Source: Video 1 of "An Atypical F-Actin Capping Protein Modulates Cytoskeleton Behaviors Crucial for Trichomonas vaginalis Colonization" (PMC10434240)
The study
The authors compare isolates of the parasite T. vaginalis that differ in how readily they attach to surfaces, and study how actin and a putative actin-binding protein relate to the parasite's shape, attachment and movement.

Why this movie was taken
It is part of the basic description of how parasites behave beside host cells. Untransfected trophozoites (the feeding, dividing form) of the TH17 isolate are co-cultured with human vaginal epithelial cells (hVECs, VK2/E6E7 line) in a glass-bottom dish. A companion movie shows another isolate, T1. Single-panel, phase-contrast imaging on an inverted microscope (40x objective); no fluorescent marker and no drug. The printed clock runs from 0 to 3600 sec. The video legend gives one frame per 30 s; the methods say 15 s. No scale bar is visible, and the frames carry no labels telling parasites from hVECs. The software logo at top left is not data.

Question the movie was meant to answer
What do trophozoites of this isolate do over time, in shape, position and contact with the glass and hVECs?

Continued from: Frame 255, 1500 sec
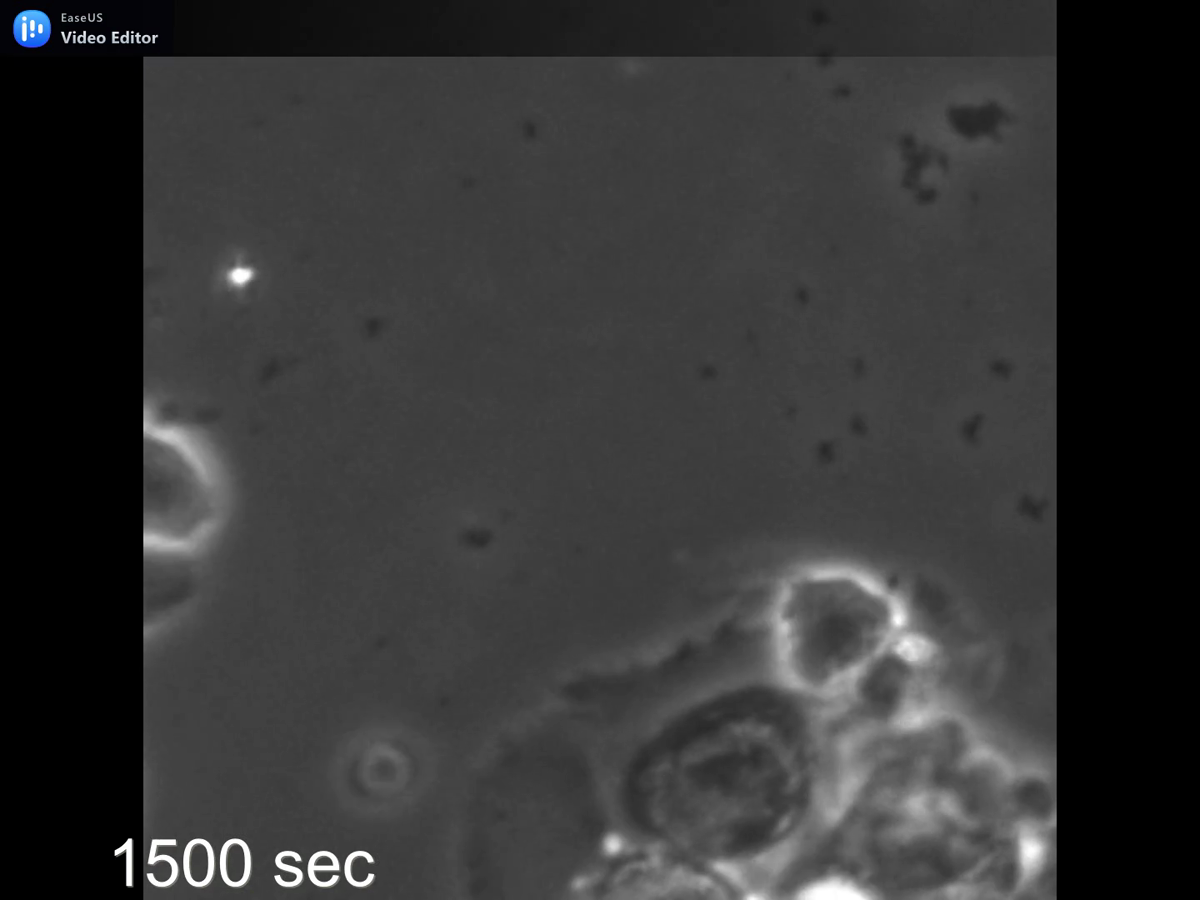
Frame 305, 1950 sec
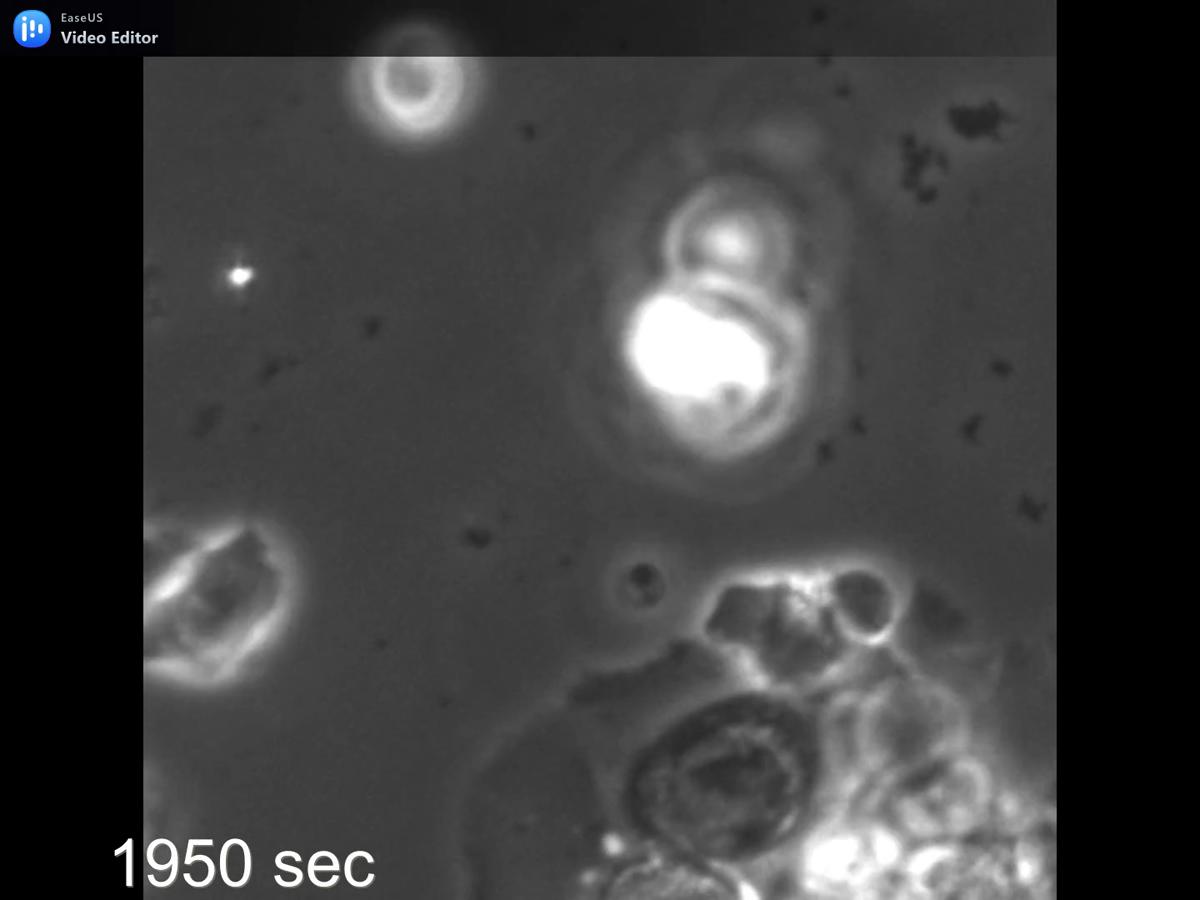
The granular cell keeps its hold on the host margin while changing from a compact ball to a flatter, irregular body. First it draws into a teardrop pointing at the small bright body beside it, which shrinks and disappears, so that was a bleb or a briefly attached cell. Later a large, smooth ring and bright material overlap the granular cell. A giant bleb is possible, but a similar ringed cluster floating over open glass soon afterwards favours cells passing above. Once uncovered, the granular cell has angular edges and a smooth, round lobe or neighbouring cell at one end.

The second granular cell almost leaves view, then re-extends and shifts along the field edge over the flat, dark patch beside it, so its retreat was temporary, probably another actin-driven protrusion cycle. A bright line across it may be a fold or a border with another cell.

More bright, rounded cells gather over the epithelial border, but the nucleus and visible lamella remain intact.

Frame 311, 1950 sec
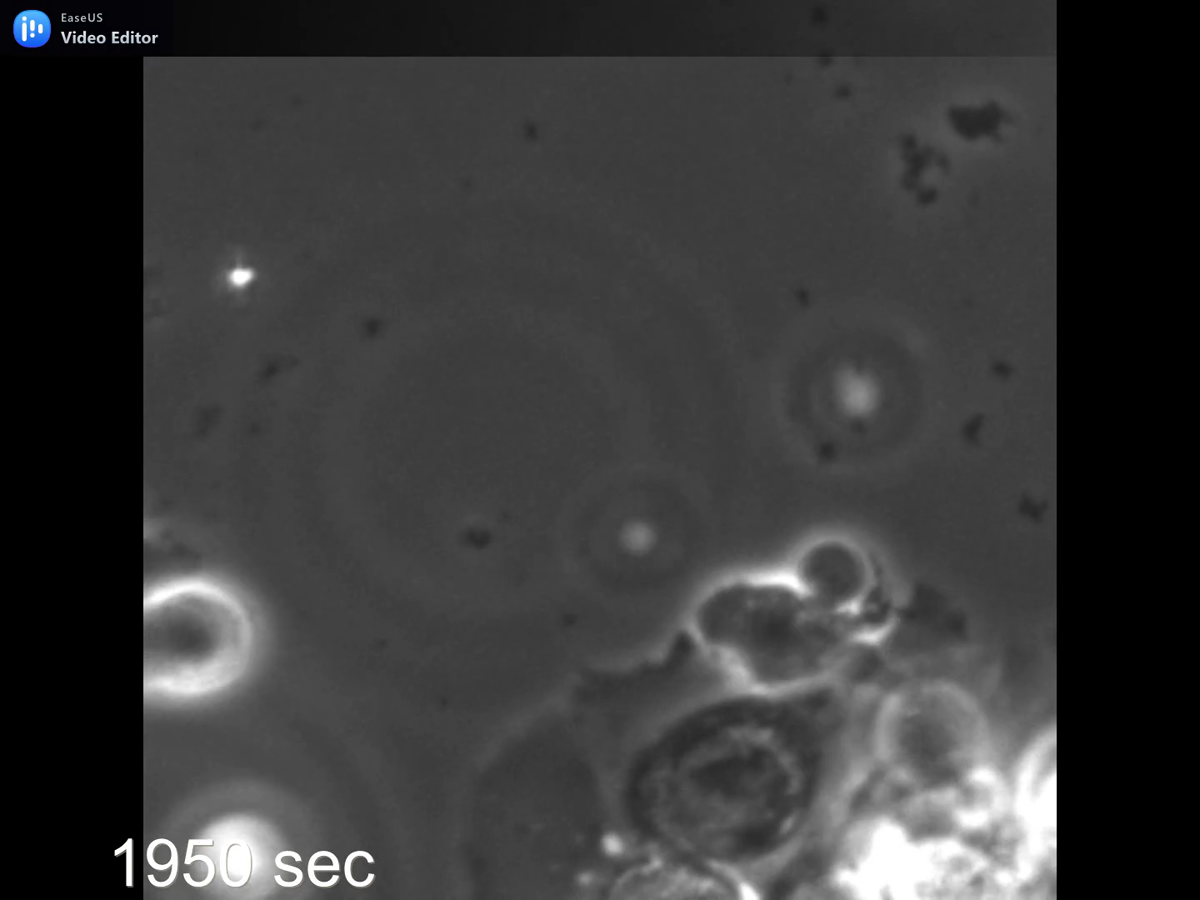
The loosely attached population turns over within a single recording step, while the attached cells only remodel. The bright cluster leaves the open glass, and faint rings and blurred spots now mark cells well above focus. Its abrupt loss supports the view that it was floating rather than adhering, although swimming and drift cannot be separated here.

The second granular cell rounds again: its flat, angular end becomes a shorter, smooth lobe with a thick, bright rim, and the bright line across it disappears. Cortical contraction probably drives this, so its re-extension was also short-lived.

On the host margin, the granular cell stays anchored and becomes smoother and more elongated. Its round lobe shifts around the edge toward open glass, leaving small irregular projections nearby. This resembles the earlier travelling bleb, but a small attached neighbour rolling along the cell remains possible. Bright cells still crowd the epithelial border, and the host nucleus and visible lamella barely change.

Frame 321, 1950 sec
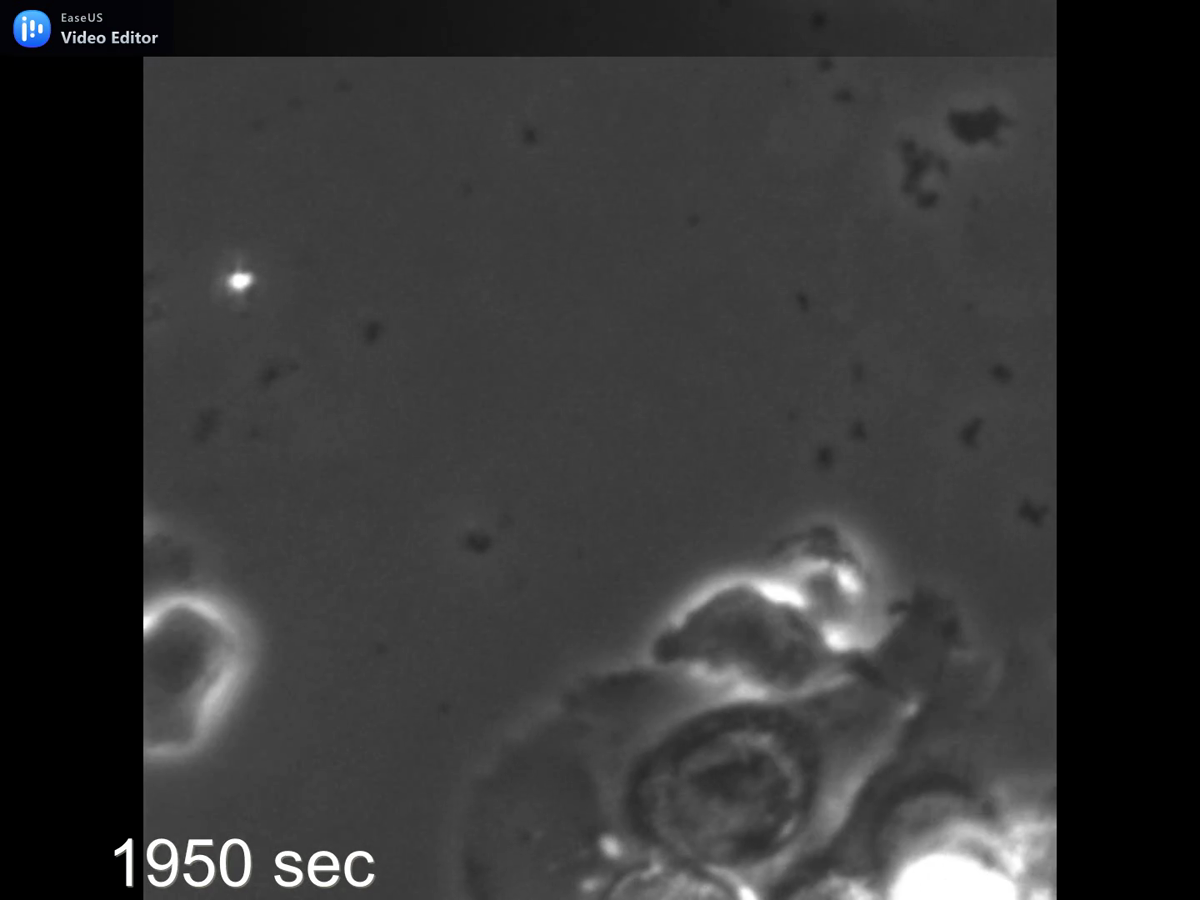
The attached cells flatten again while the loosely held cells on the epithelial border disperse, all in one abrupt step, so the order is not resolved. The granular cell stretches into a lens with a dark, pointed tip reaching toward the site of its old foot, probably by renewed protrusion along the host margin. Its smooth round lobe is gone, replaced by an irregular, bright body with a thin, ruffled edge; a retracting bleb or a small neighbour starting to spread would both fit.

On the side away from the foot, the serrated tip of the host lamella is now clear and joined to the granular cell by thin strands. With the border cells gone, this tip is seen to be continuous with the nucleated epithelial cell, and the host edge appears to run inward from it, beneath or beside the granular cell. The lamella has therefore probably drawn back there while it was hidden.

The ringed body and much of the bright mass leave the border, exposing a continuous host edge. This favours reversibly attached cells over epithelial blebs. The second granular cell turns angular, reversing its rounding, and the host nucleus stays unchanged.

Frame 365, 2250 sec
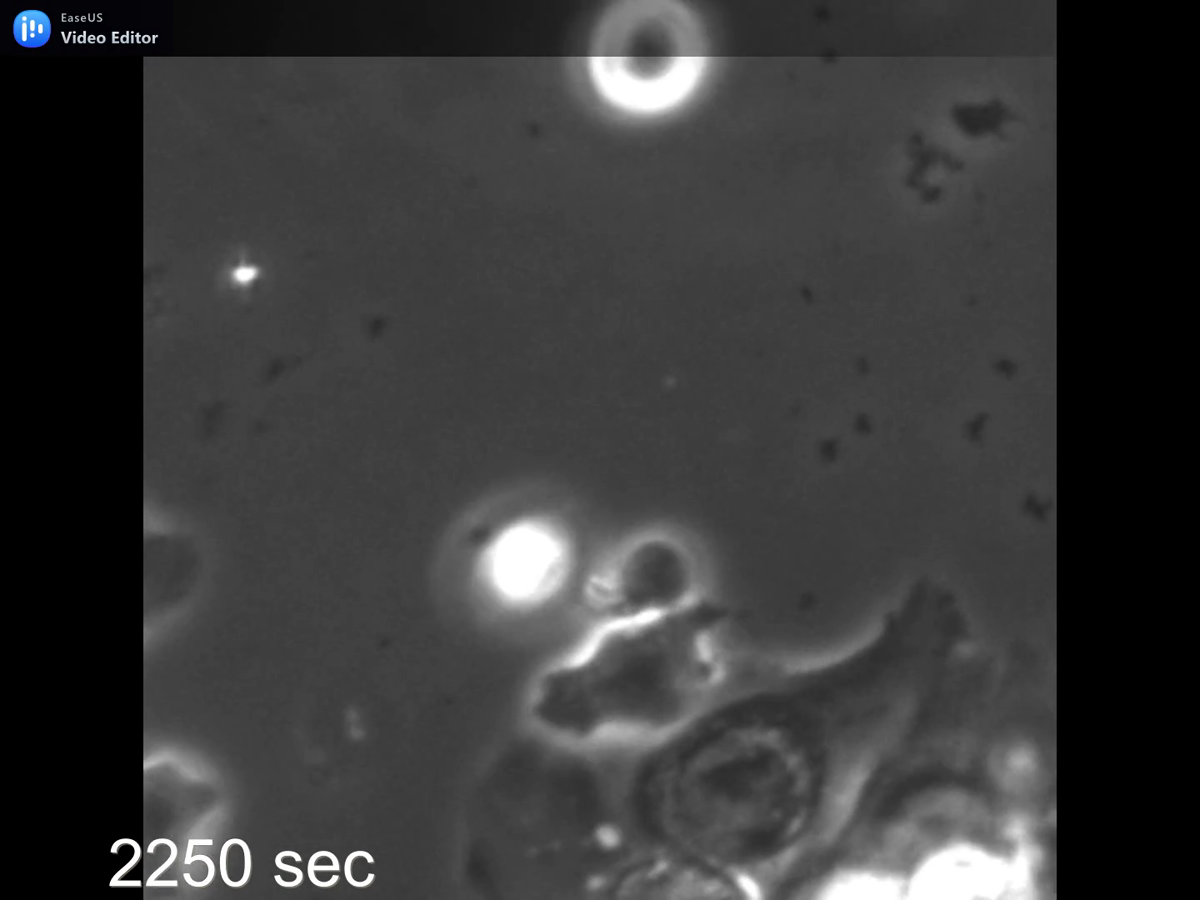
The granular cell resumes crawling, moving most of a body length along the host margin. It first extends a pointed front while strands still tether its rear to the serrated host tip; the rear then lets go and shortens, and the front blunts into a rough, broad edge. This order fits actin-driven protrusion followed by contraction and release of rear adhesions.

Its departure reveals the largest change in the epithelial cell so far: a lamella that was convex at the start now has a smooth, concave edge between the serrated tip and the nuclear region. Where the granular cell had sat, the edge lies roughly half a nuclear length inside its original line, over what is now bare glass. The arc suggests tension between remaining adhesions. The granular cell may have peeled or displaced the lamella, or the epithelial cell may have withdrawn it; the retraction itself was hidden. No tear is visible.

A round body travels with the granular cell while irregular material on its edge changes sides repeatedly. A small attached cell turning in place now seems likelier than a short-lived bleb, but identity stays open.

The second granular cell leaves view; the angular cell later appearing farther along that margin may be it. Other rounded cells pass without spreading, though one ends close beside the granular cell.

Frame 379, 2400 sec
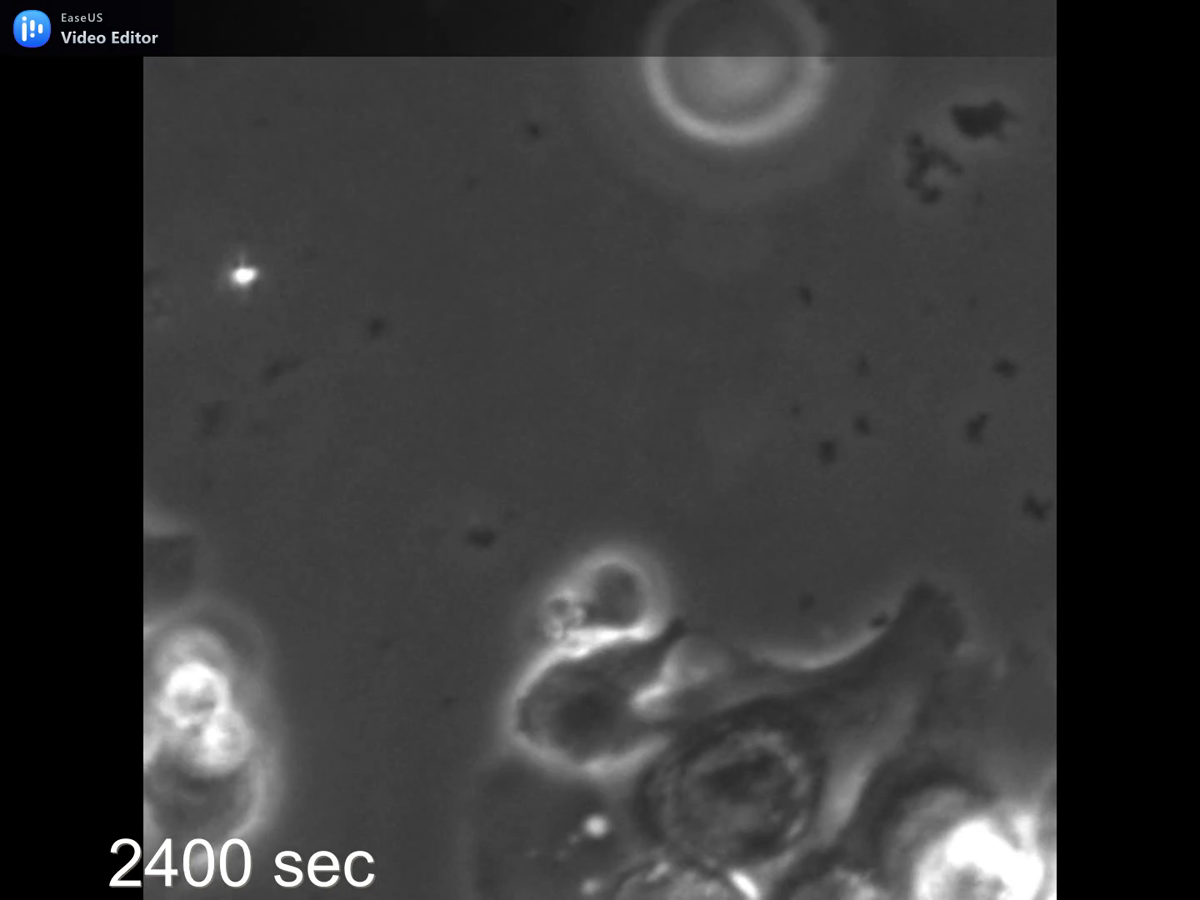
The granular cell consolidates its new position instead of crawling on. Its rough front first smooths into a rounded, bright-rimmed edge with only a small advance, as expected if protrusion slows and cortical tension evens out the margin. Late in the interval, the side facing the host lamella opens into a bright-edged cleft occupied by a smooth, pale lobe. This may be a bleb or partial withdrawal of the rear, though a small cell wedged between the two would look similar. The attached round body stays with it, and its irregular material now keeps to one side and looks more vesicular, which supports a separate cell or fragment but does not identify it.

The bright round cell nearby moves off over the glass without spreading, then disappears. A cluster of rounded cells arrives abruptly over the angular cell at the far margin and rearranges there. A broader, smooth-edged body now lies beneath or beside it, perhaps the angular cell spreading. The host nucleus and lamella remain intact.

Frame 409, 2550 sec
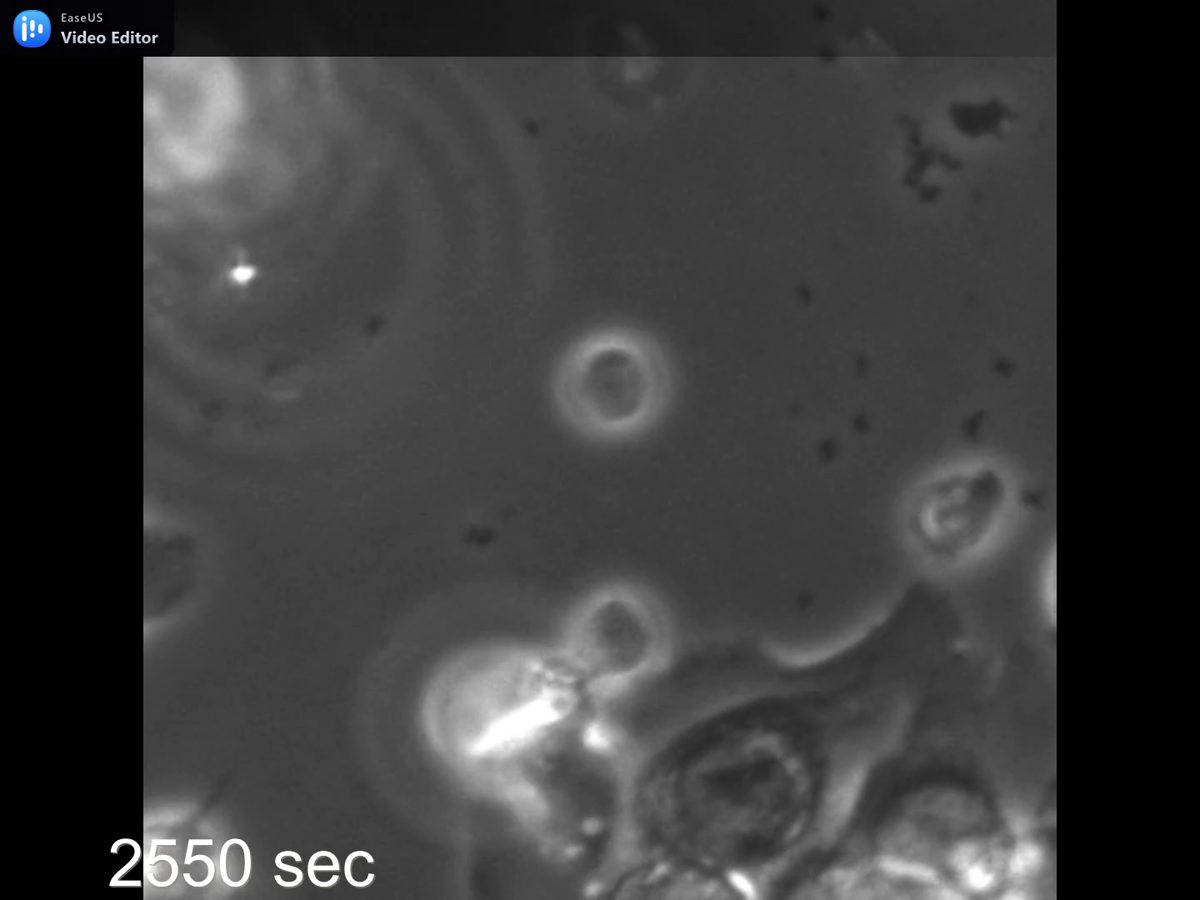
The granular cell repolarizes and slides deeper along the host margin instead of settling. Its cleft closes early and the pale lobe vanishes, so that was a short-lived bleb or a transient neighbour. The rounded edge then sharpens into a point facing open glass. Later the body narrows and shifts over the thin sheet beside the epithelial nucleus. Renewed contraction with detachment from the upper margin probably drives this. The round body stays near its old place on the lamella while the granular cell moves away, which supports a separate attached cell.

The epithelial cell begins to refill the vacated space. A dark, ragged ledge of lamella appears beside the smooth concave edge and lengthens toward the round body over successive images, probably by actin-driven protrusion, so the host margin is still active.

At the end, a large, smooth, bright globe with out-of-focus rings abruptly overlaps the granular cell. A passing cell fits best, though a giant bleb is possible. The cluster at the far margin leaves and the body beneath it withdraws from view. New rounded cells appear over the glass, one touching the lamella's tip, none spread. The host nucleus keeps its place.

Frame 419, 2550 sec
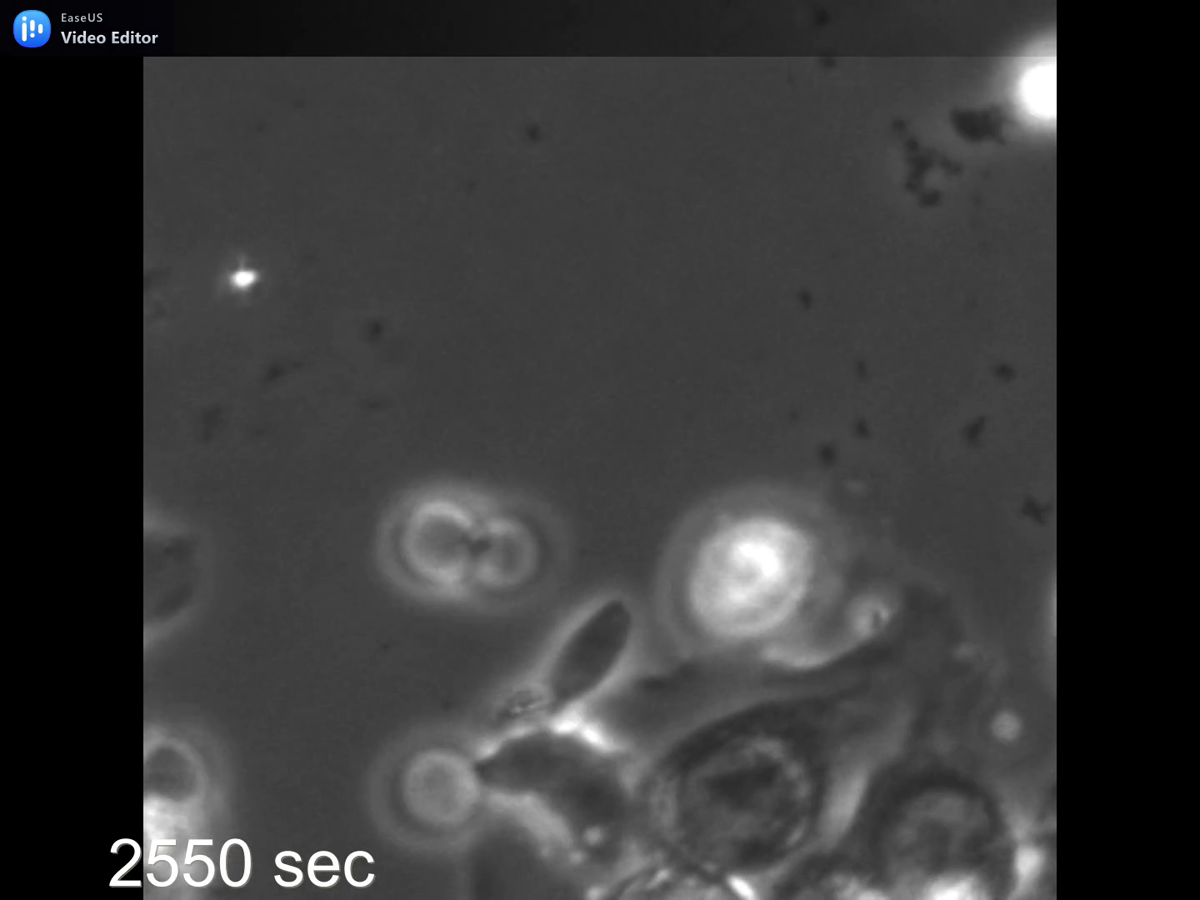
The round body beside the granular cell changes shape actively while staying attached at one end, the clearest sign yet that it is a separate living cell. It first becomes pear-shaped with a small dark tip pointing away from the host, then draws out into a slender, dark spindle with its base and irregular material still in place. Cytoskeletal remodelling around a persistent adhesion would explain this, and its size and shape suit a trophozoite; tilting of an already elongated cell could contribute.

The large globe is gone early, favouring a passing cell over a giant bleb. The granular cell beneath has a scalloped edge and a point toward open glass; the edge then smooths, and a pale, rounded cell meets the point. A joined pair of rounded cells appears over the glass, either touching or dividing, and a large bright cell floats over the outer edge of the lamella. The host nucleus and the ragged ledge of lamella remain in place.

